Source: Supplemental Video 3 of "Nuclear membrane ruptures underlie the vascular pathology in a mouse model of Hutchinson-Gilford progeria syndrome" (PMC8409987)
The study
The authors use cultured mouse aortic smooth muscle cells and mice to study progerin, the mutant lamin A protein of Hutchinson-Gilford progeria syndrome, and its effects on the cell nucleus. The cells are an immortalized line carrying a doxycycline-inducible construct for human progerin or, as a control, human wild-type prelamin A.

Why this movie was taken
It is part of the live imaging of cells expressing one of these two proteins. The file gives no genotype; it is most likely the progerin line, but this is not certain. All cells carry GFP with a nuclear localization signal (green); the signal marks nuclei, and GFP in the cytoplasm is used as a readout of nuclear membrane integrity. Doxycycline was added 24 h before imaging. Methods: confocal, 20x objective, composites of ten 1 µm sections, tiled field, one image every 10 min for 24 h at 37°C. The file has 124 frames and no printed clock. One panel, green only. Scale bar 100 µm.

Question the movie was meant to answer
Where is the nuclear-targeted GFP over time, and do the nuclei and cells change during imaging?

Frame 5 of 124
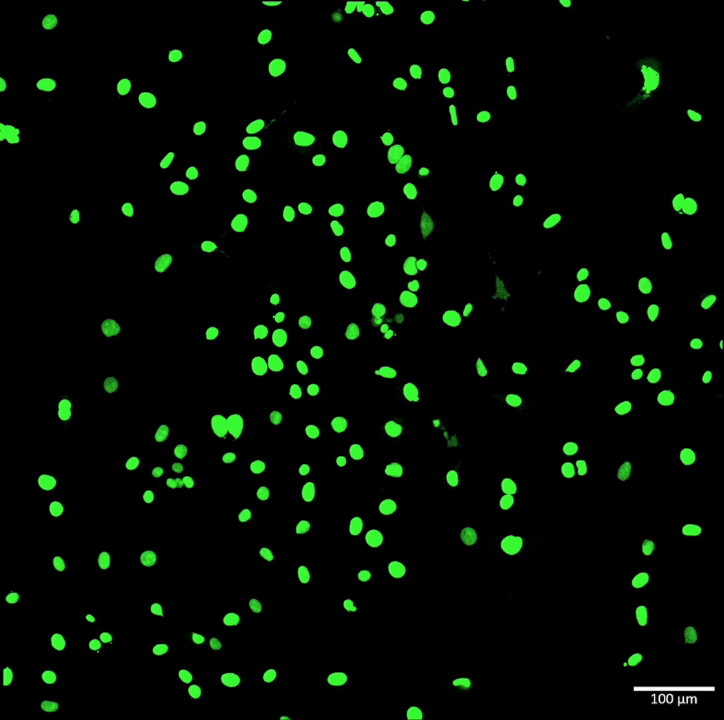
These are mouse aortic smooth muscle cells, and only their nuclei stand out because importins continually carry NLS-GFP through the nuclear pores. Keeping it inside also requires an intact envelope, which is two membranes supported from within by the lamina, a meshwork of A- and B-type lamins. Wild-type prelamin A is normally farnesylated, then cleaved by ZMPSTE24 to release mature lamin A. Progerin lacks that cleavage site, so it stays farnesylated and membrane-associated, and in other work it stiffens and deforms the lamina. If the membrane tears, GFP should spill into the cytoplasm, then return by import if the hole is resealed.

About a day into doxycycline induction, most cells still hold GFP in compact, round to oval nuclei, so their envelopes are largely intact. Differences in brightness probably reflect reporter expression. Some nuclei already carry small buds or neighbouring fragments, and others are lobed or paired, suggesting local lamina weakness or earlier faulty division. A few cells depart from nuclear confinement: dim GFP fills angular or spindle-shaped outlines, and one irregular bright nucleus sits in a faintly labelled cell body. Rupture could explain these, but so could mitotic envelope breakdown or cell death; one frame cannot decide. The saturated nuclei and dark background could also hide weak leakage.

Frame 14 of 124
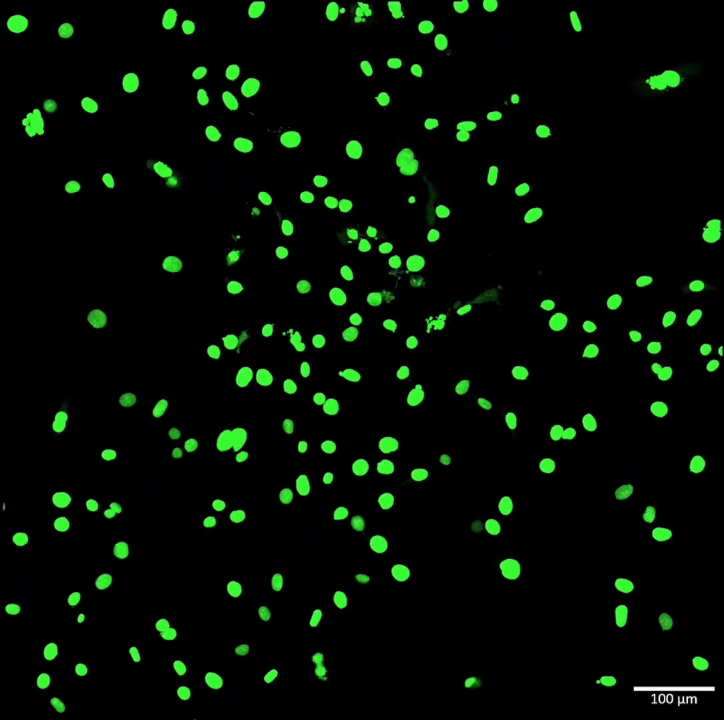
Over about two hours (some steps between images look doubled, so times are approximate), some cells in the crowded centre lose their nuclear barrier and then their nuclear form. The clearest goes from a compact, bright nucleus to a spindle-shaped cell filled with GFP within about 10 minutes, as a large envelope tear or mitotic envelope breakdown would allow. GFP then lies in a compact, rounded body with some debris for about 40 minutes and breaks into dim pieces. Rounding for mitosis followed by a disturbed exit fits this order; rupture with contraction, or early apoptosis, remains possible.

The dim GFP-filled spindle present at the start divides its contents unequally. By the next image it is two bodies: the upper one gathers GFP into small bright nuclei within about 20 minutes, while the lower one spreads, dims and never regains a bright nucleus. One division that leaves most chromatin on one side would explain both, so lasting diffuse GFP here may mark a cell body without a working nucleus rather than an unrepaired tear.

More beaded clusters now appear, yet most nuclei still retain GFP, so failure is cell-by-cell. Progerin-weakened lamina under cytoskeletal pulling is a plausible cause, but unproven here.

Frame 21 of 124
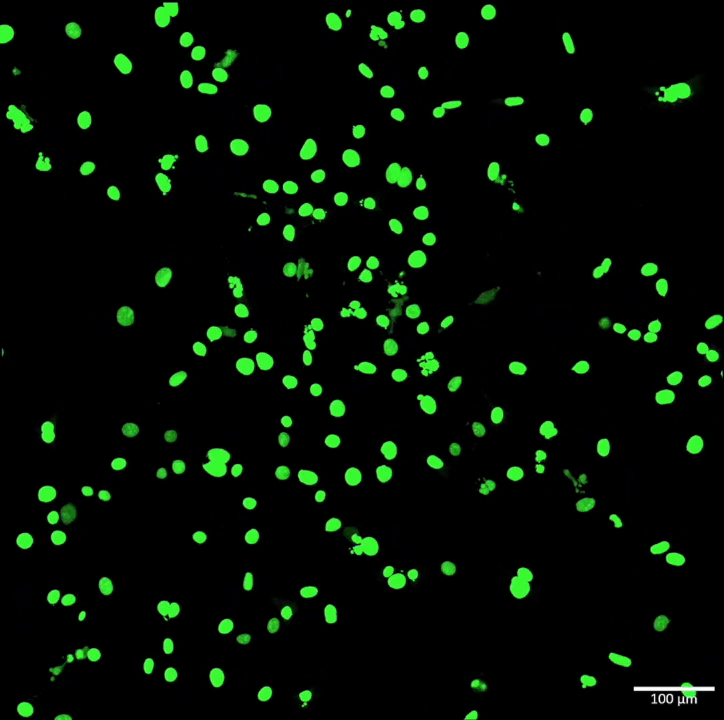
Some cells lose nuclear GFP and then recover it, so barrier failure here is not always terminal. The clearest case is an intact-looking nucleus in the crowded region that is briefly surrounded by cytoplasmic GFP and is free of it by the next image, consistent with a small tear that reseals while importins recover the reporter. A second case is less certain: a dim, elongated GFP-filled cell loses its haze over about 30 to 40 minutes once a small, compact nucleus lies within it, but that nucleus seems to arrive from a bright, narrow neighbour, so it may have overlapped or merged with the diffuse cell rather than re-formed there.

The cell that flooded and rounded earlier now shows bright globules while its cytoplasm spreads and fills with haze. The haze clears within about an hour and GFP stays concentrated in a lobed cluster. Those fragments probably have sealed, import-competent envelopes, as after faulty mitotic reassembly or severe rupture with repair, and apoptosis is now unlikely for this cell.

Older clusters also persist. One spindle-shaped cell still remains diffuse, and new clusters appear elsewhere, though most nuclei retain GFP.

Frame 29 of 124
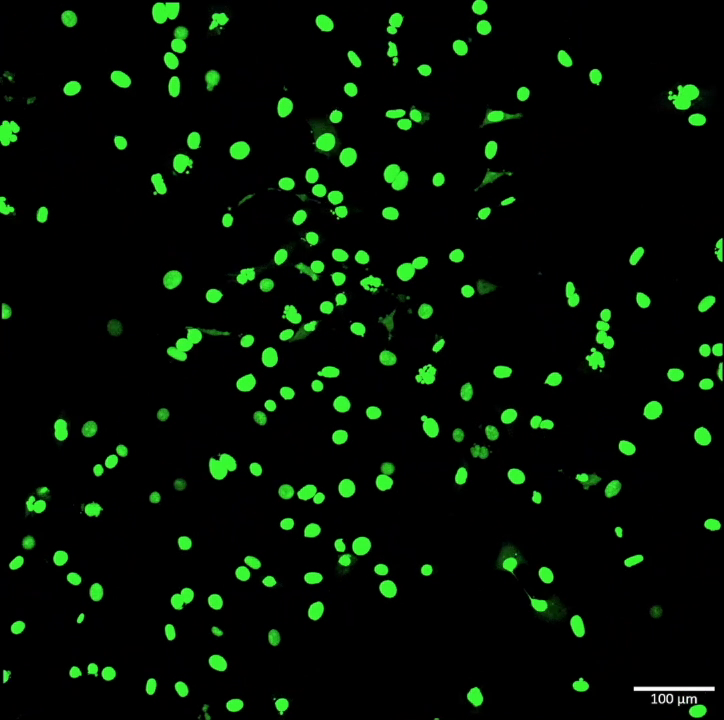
Several cells now let GFP out of the nucleus, with very different outcomes. A large nucleus at the lower edge of the colony keeps its GFP compact until, by the next image, GFP floods the surrounding cell body, where two bright cores can already be seen. Over the next 40 minutes these move apart as two cells, each with a bright nucleus and a cytoplasmic haze, and the nuclei become drawn out into thin tails pointing at each other. Mitotic envelope breakdown with incomplete chromosome separation would explain paired tails, as when a chromatin bridge links daughter nuclei; a ruptured binucleate cell pulling apart remains possible without a chromosome marker. Elsewhere, cytoplasm fills with GFP around nuclei that keep their shape and brightness, more like a small tear.

By contrast, several small GFP-filled bodies in the crowded centre never regain a nucleus over almost two hours, yet keep changing shape and extending processes. They are therefore probably not simply dead; they may be cells with unrepaired nuclei or fragments lacking one. Bead-like clusters persist, and a new one forms beside a row of intact nuclei, where a dim sphere becomes bright beads in a hazy cell within about 30 minutes.

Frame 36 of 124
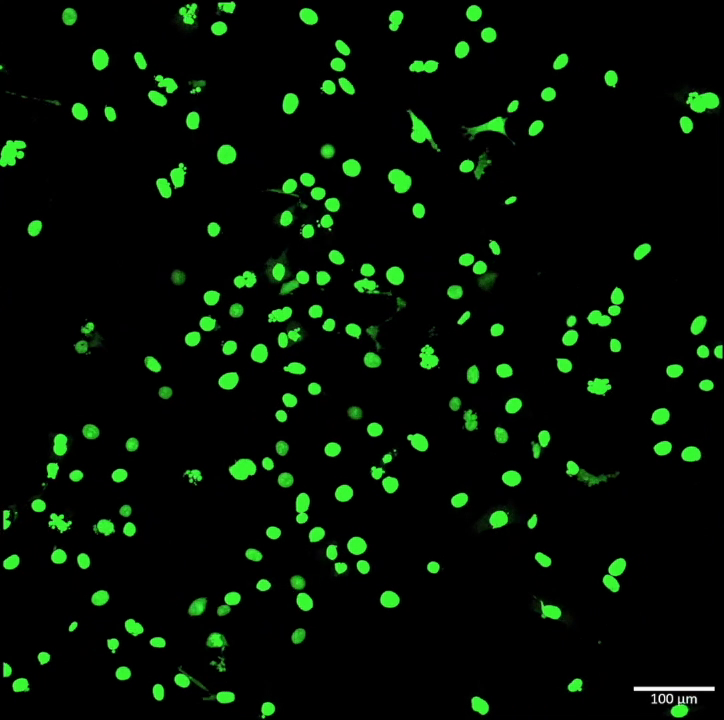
Cells now follow a shared sequence of spilling GFP and becoming dim and round. Just below the centre, a large bright nucleus empties into a spindle-shaped cell between two images, the cell shortens 10 minutes later, and after that a small dim sphere is left. The sphere could be a nucleus that has regained some import, or a whole cell rounded for mitosis with GFP diluted after envelope breakdown. At least two other compact nuclei, to the left and lower in the colony, fall to similar dim spheres in the last step with no spill caught in between. My first note credited brightness differences to reporter expression; some dim bodies may instead be cells that have lost their nuclear barrier.

One dim nucleus at the left then breaks up: it becomes irregular and yields two separate lobed masses, brighter than the parent, with faint cytoplasm between them. Faulty division would explain the pairing; rupture with fragmentation remains possible.

Near the upper edge, a cell that was leaking around a distinct nucleus is now filled almost evenly, so its defect has probably widened, unless its thickened body hides the nucleus. The two possible daughter cells are briefly joined by one thin GFP thread running from nucleus to nucleus, which then breaks. That supports division with a bridge; their nuclei stay bright while the haze thins, suggesting slow re-import.

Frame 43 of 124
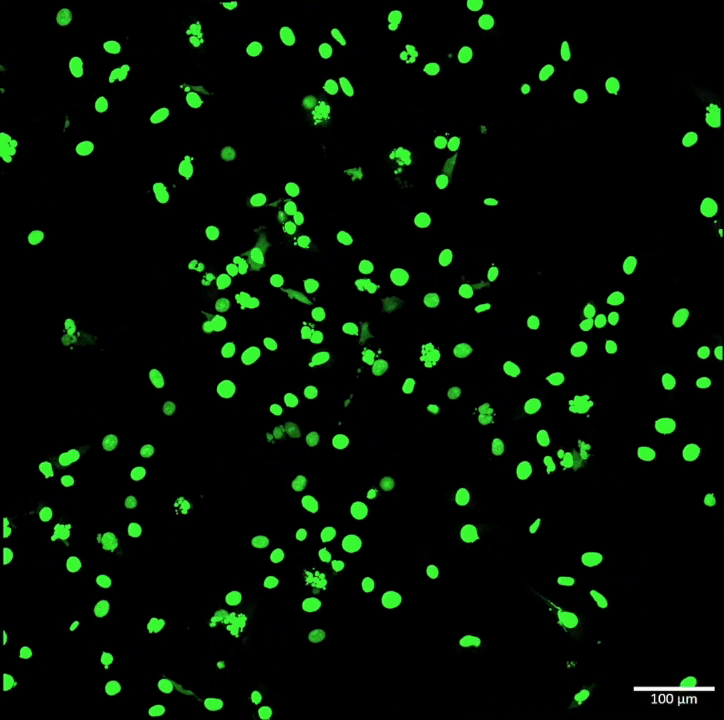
Barrier loss now often passes through a dim, rounded stage and ends in fragmented nuclei, bright or faint. Above the crowded centre, a large bilobed nucleus empties into its spread cell within 10 minutes. GFP then draws into a dim compact body, and within about 50 more minutes bright globules form a cluster. Nearer the top, a dim sphere that had held its shape for about 50 minutes scatters into bright beads by the next image. Import has therefore probably resumed in several small nuclei, and the rounding and timing fit a faulty mitosis; rupture with repair remains possible.

Another large lobed nucleus further down also spills its GFP, becomes a dim body and then only a row of dim lobes, so little reporter is recovered so far. A second round nucleus near the top drops from bright to dim between two images with no visible halo. That is too fast for reduced expression; GFP may have spread through a rounded cell or leaked out of it.

The two filled cells near the upper edge part ways. One gives way to a budded bright nucleus beside its neighbour's intact one, so even prolonged leakage can be reversible. The star-shaped one contracts to a compact body, then a dim sphere, then faint pieces. A spindle-shaped neighbour stays diffuse.

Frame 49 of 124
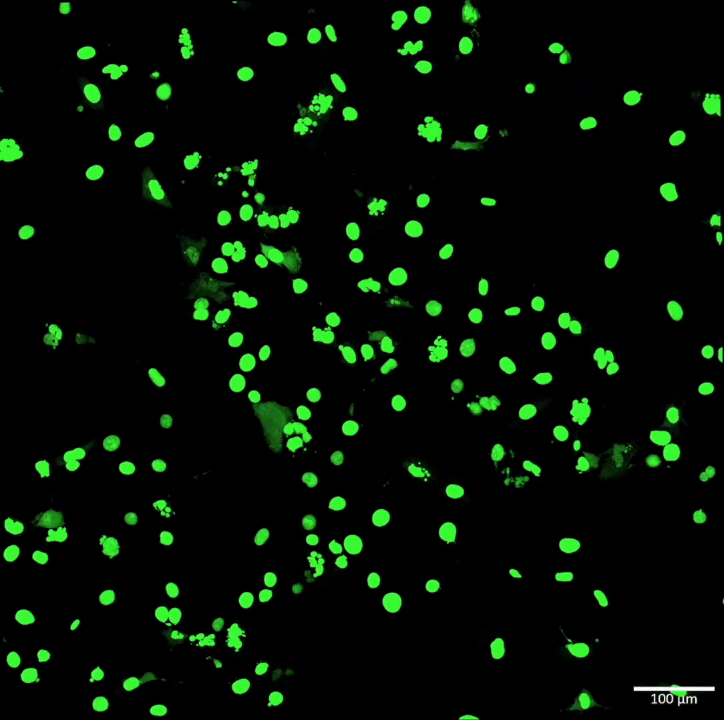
Several nuclei now pass through a brief dim, round stage before GFP collects in bright globules. In the right half of the crowd, a bright nucleus is replaced between two images by a dim sphere, which persists for 20 to 40 minutes, then becomes beads. Older dim bodies, one just below the centre and another higher up, also give way to brighter clusters. Some spheres could be whole rounded mitotic cells, with GFP diluted after envelope breakdown and then imported into separate micronuclei. That would also explain nuclei that dim without a halo; rupture followed by fragmentation remains possible without a chromosome marker.

At the dim lobed row, a small compact nucleus touching it loses its GFP, and a broad GFP-filled cell then spreads over both. Within about 30 minutes bright lobes stand along one side while the broad body stays diffuse. Either the row has re-imported its reporter, as I did not expect, or the lobes come from the neighbour; the diffuse part may be an unrepaired or anucleate partner. Elsewhere, GFP surrounds a still-bright elongated nucleus, suggesting a smaller leak, while most nuclei retain their reporter.

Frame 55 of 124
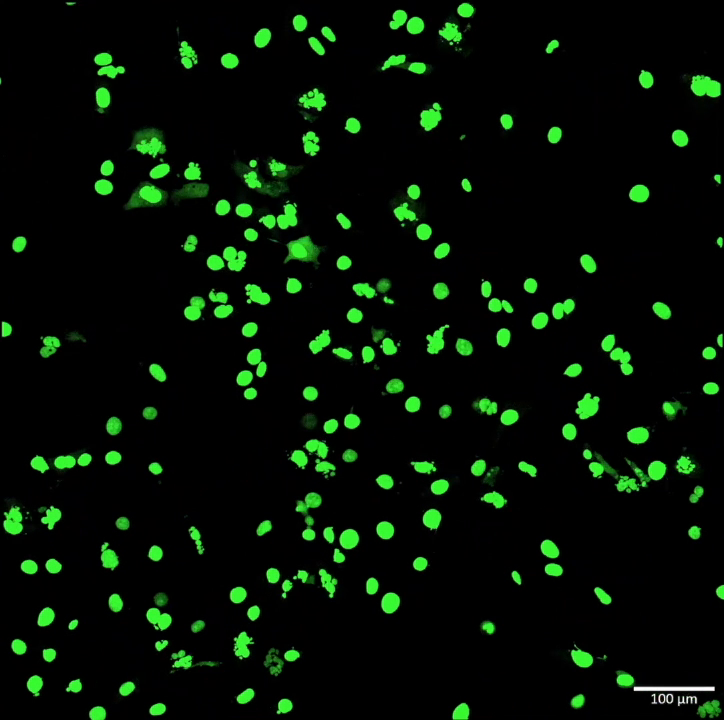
The cell I described as a diffuse, perhaps anucleate partner now collapses, so lost compartmentalization ends badly here. It keeps its broad, GFP-filled shape for about 50 minutes, breaks into small blebs by the next image, and then leaves only one faint round body. That is probably cell death, although detachment is possible; the adjacent lobed fragments keep their GFP throughout.

Above the centre, a bright round nucleus floods a spread, angular cell; 10 minutes later the cell has shrunk to a dim, oval body, which rounds into a sphere and persists to the end of the interval. The spill can therefore fall almost entirely between images, and a dim sphere can follow it. Mitotic rounding after envelope breakdown fits, as does a ruptured cell that contracts; nothing here separates them yet.

Elsewhere, faint fragments right of centre brighten into a lobed cluster within about 20 minutes, consistent with renewed import into several small nuclei. Toward the upper left, a new cluster of globules sits in GFP-filled cytoplasm, and two neighbouring cells leak around persistent bright nuclei.

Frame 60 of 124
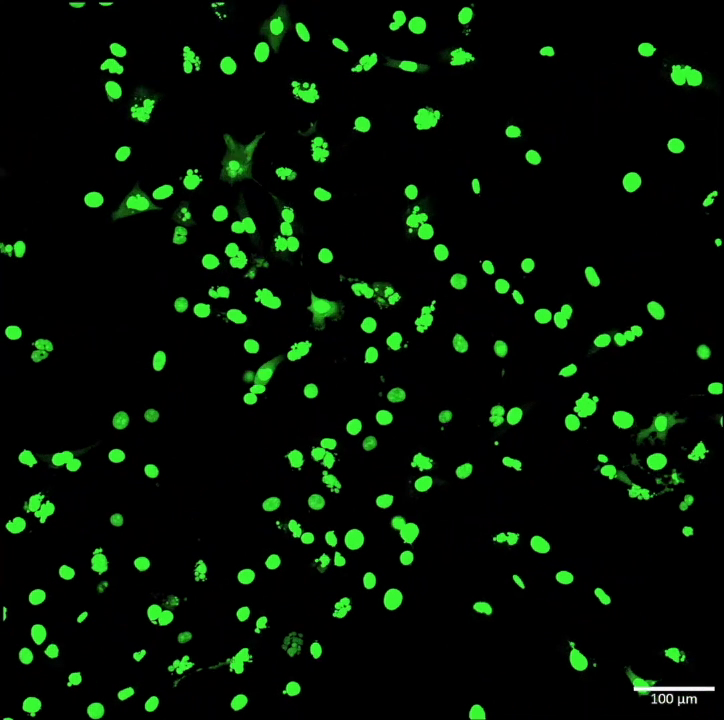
A dividing cell explains the dim sphere just above the centre that followed the flood in the last interval. Within about 30 minutes it elongates and separates into two GFP-filled spindles, as in attempted cytokinesis; 20 to 30 minutes later, bright beads appear in their shared haze. Envelope breakdown, division and import into many small nuclei fit this order, although there is no chromosome marker.

To the lower left, another bright nucleus follows the early steps: GFP fills an angular cell, and 10 minutes later a dim sphere replaces it and persists for about 40 minutes. Its neighbour now spills GFP too, so spilling while still spread may precede mitotic rounding. A third sphere, left of the star-shaped cell, elongates and breaks into pieces.

Other leaks look different. The star-shaped cell crawls toward the centre for about 70 minutes with GFP in its cytoplasm around a still-visible nucleus; it has leaked in this way since early in the movie, suggesting an interphase defect that leaves it alive and motile. At the upper left, an evenly diffuse cell regains small bright pieces inside its haze, so import has probably resumed in several small nuclei.

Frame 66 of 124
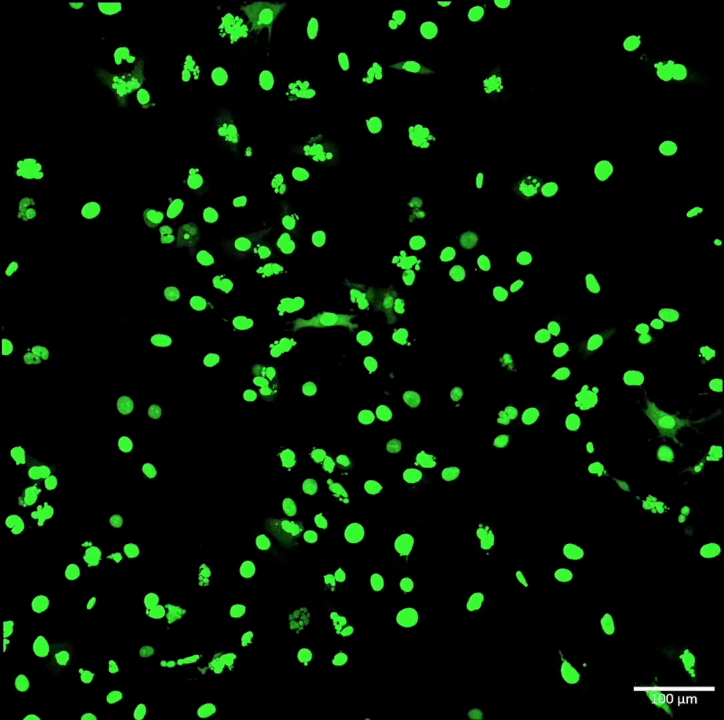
Already fragmented nuclei are now failing in their turn, so the sealed envelopes I inferred for such clusters (frame 21) are often not stable. A beaded cluster toward the lower right floods its spread cell within 10 minutes, and about 30 minutes later GFP is back in bright globules; one low in the centre does this between two images. Two more leak at the end, at the upper left and below the centre. By contrast, a cluster just above the centre floods its cell, contracts and ends as faint pieces, from reporter loss, early death or another attempt at rounding. In other cells, ruptured micronuclei commonly stay open for the rest of interphase (PMC8605325); recovery here suggests that these larger pieces, or enough of them, can still be resealed.

The lower-left neighbour that was spilling GFP becomes a dim sphere, then bright globules about 40 minutes later. A nucleus at the upper right dims to a sphere for about an hour before beading, again fitting faulty mitosis. The star-shaped cell stretches into a spindle, still leaking around an intact-looking nucleus, while haze thins in two leaking cells at upper left, probably by re-import.

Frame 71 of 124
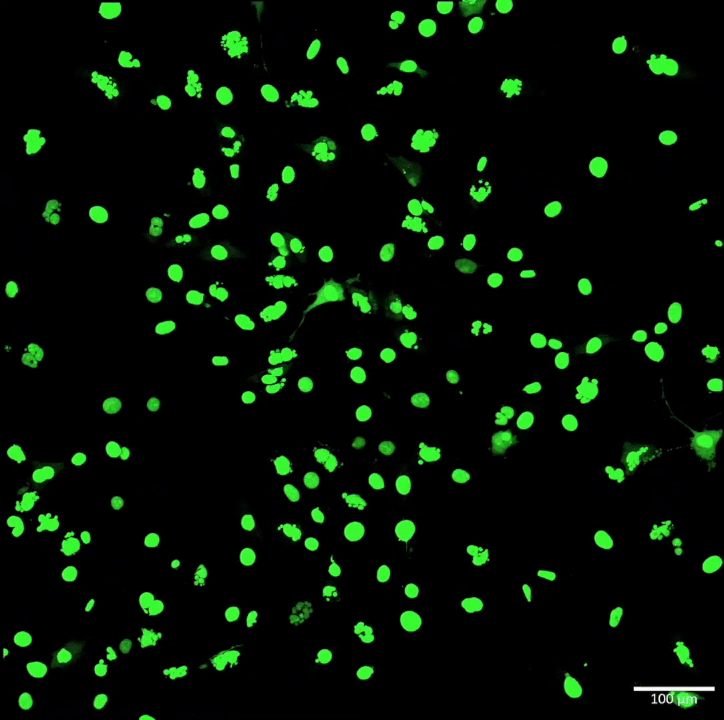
Fragmented nuclei keep opening and resealing, so for many, leakage is a recurring state rather than the end. A cluster in the right half below the centre starts to leak, floods its cell, and has GFP back in the beads about 30 minutes after the peak. A cluster nearer the midline takes about as long, ending as smaller bright pieces. Haze also clears around clusters at the upper left and below the centre. In other cells, ESCRT-III closes envelope holes in interphase (PMC8657813); similar repair followed by import would explain this.

The faint pieces above the centre, which I read as possible reporter loss or early death, probably become a thin, then broader GFP-filled cell that spreads upward over about 70 minutes, making death unlikely.

The spindle-shaped cell broadens at one end and draws out a long tail, while another at the right edge also migrates. Both hold GFP more strongly in the nucleus than in the cytoplasm, probably because import partly offsets a persistent leak. Migration may strain the nucleus, but a previously compact nucleus right of centre now leaks too.

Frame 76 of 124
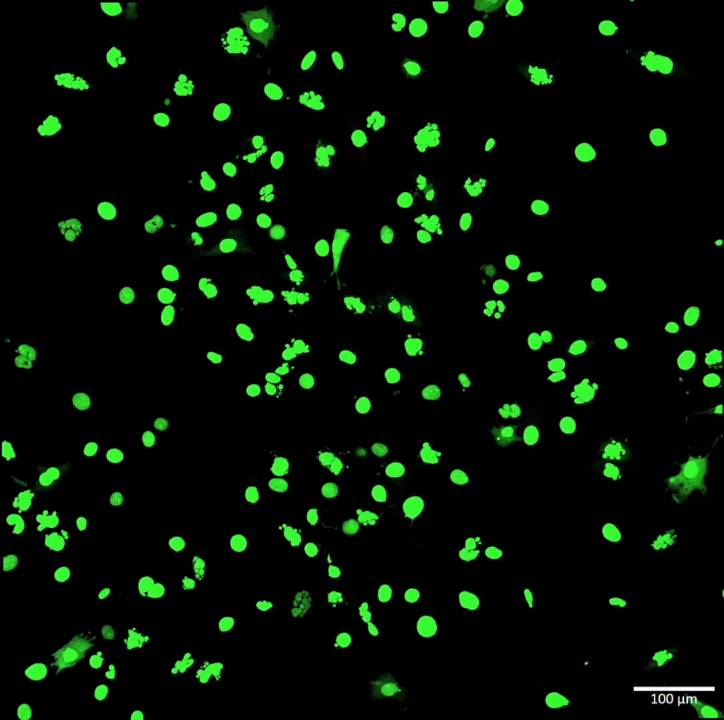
Cells now show both likely endings of a spill: mitotic rounding and interphase repair. Below the centre, a large nucleus floods a spindle-shaped cell within 10 minutes, then a dim sphere replaces it, still flanked by thin strands. If those are retraction fibres, they support mitotic rounding with the envelope already open, though a shrunken, ruptured cell is possible.

The thin GFP-filled cell above the centre contracts, and bright lobes re-form as its haze fades, indicating several import-competent nuclei and further weakening my early-death reading. A cluster at lower right clears, floods its cell again and is largely recovered by the next image; fragments at upper left take about 20 to 30 minutes, so cycles of failure and resealing continue.

Previously compact nuclei fail too: one near the lower edge suddenly leaks but keeps its shape. The central migrating cell pulls upward and draws in its tail, ending as an evenly filled wedge; its nuclear barrier may have worsened, or its thickened body may hide the nucleus.

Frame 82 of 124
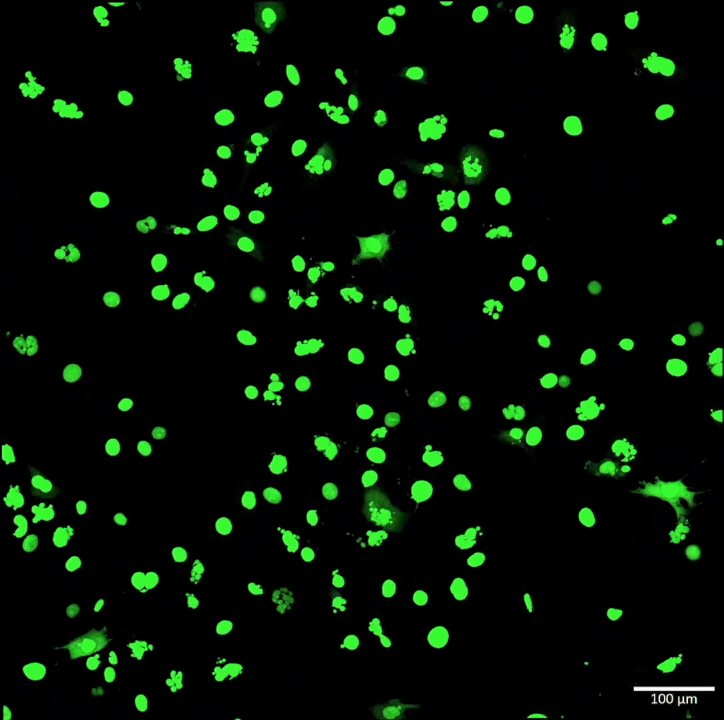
The central migrating cell keeps GFP enriched in its nucleus despite a continuing leak, so import still competes with loss. As the wedge spreads over about 40 minutes, a distinct nucleus reappears and persists; its thickened body probably hid it, making the worse barrier failure I considered less likely.

The dim sphere below the centre becomes irregular, then two dim lobes, then pieces: small beads are left on one side, and on the other a broad GFP-filled cell spreads out with many bright fragments inside. Rounding, an unequal split and re-spreading fit failed mitosis with import into micronuclei, although an older cluster lies against it and makes its identity uncertain. Right of centre, a faint body becomes a bright beaded row within about 20 to 30 minutes, again suggesting several import-competent nuclei.

Several dim spheres newly appear on the right, one replacing a bright nucleus between two images; mitotic entry or rupture could explain them. Above the centre, one fragmented cell leaks and its neighbour floods soon after, showing that beaded nuclei remain fragile. Most compact nuclei still retain GFP.

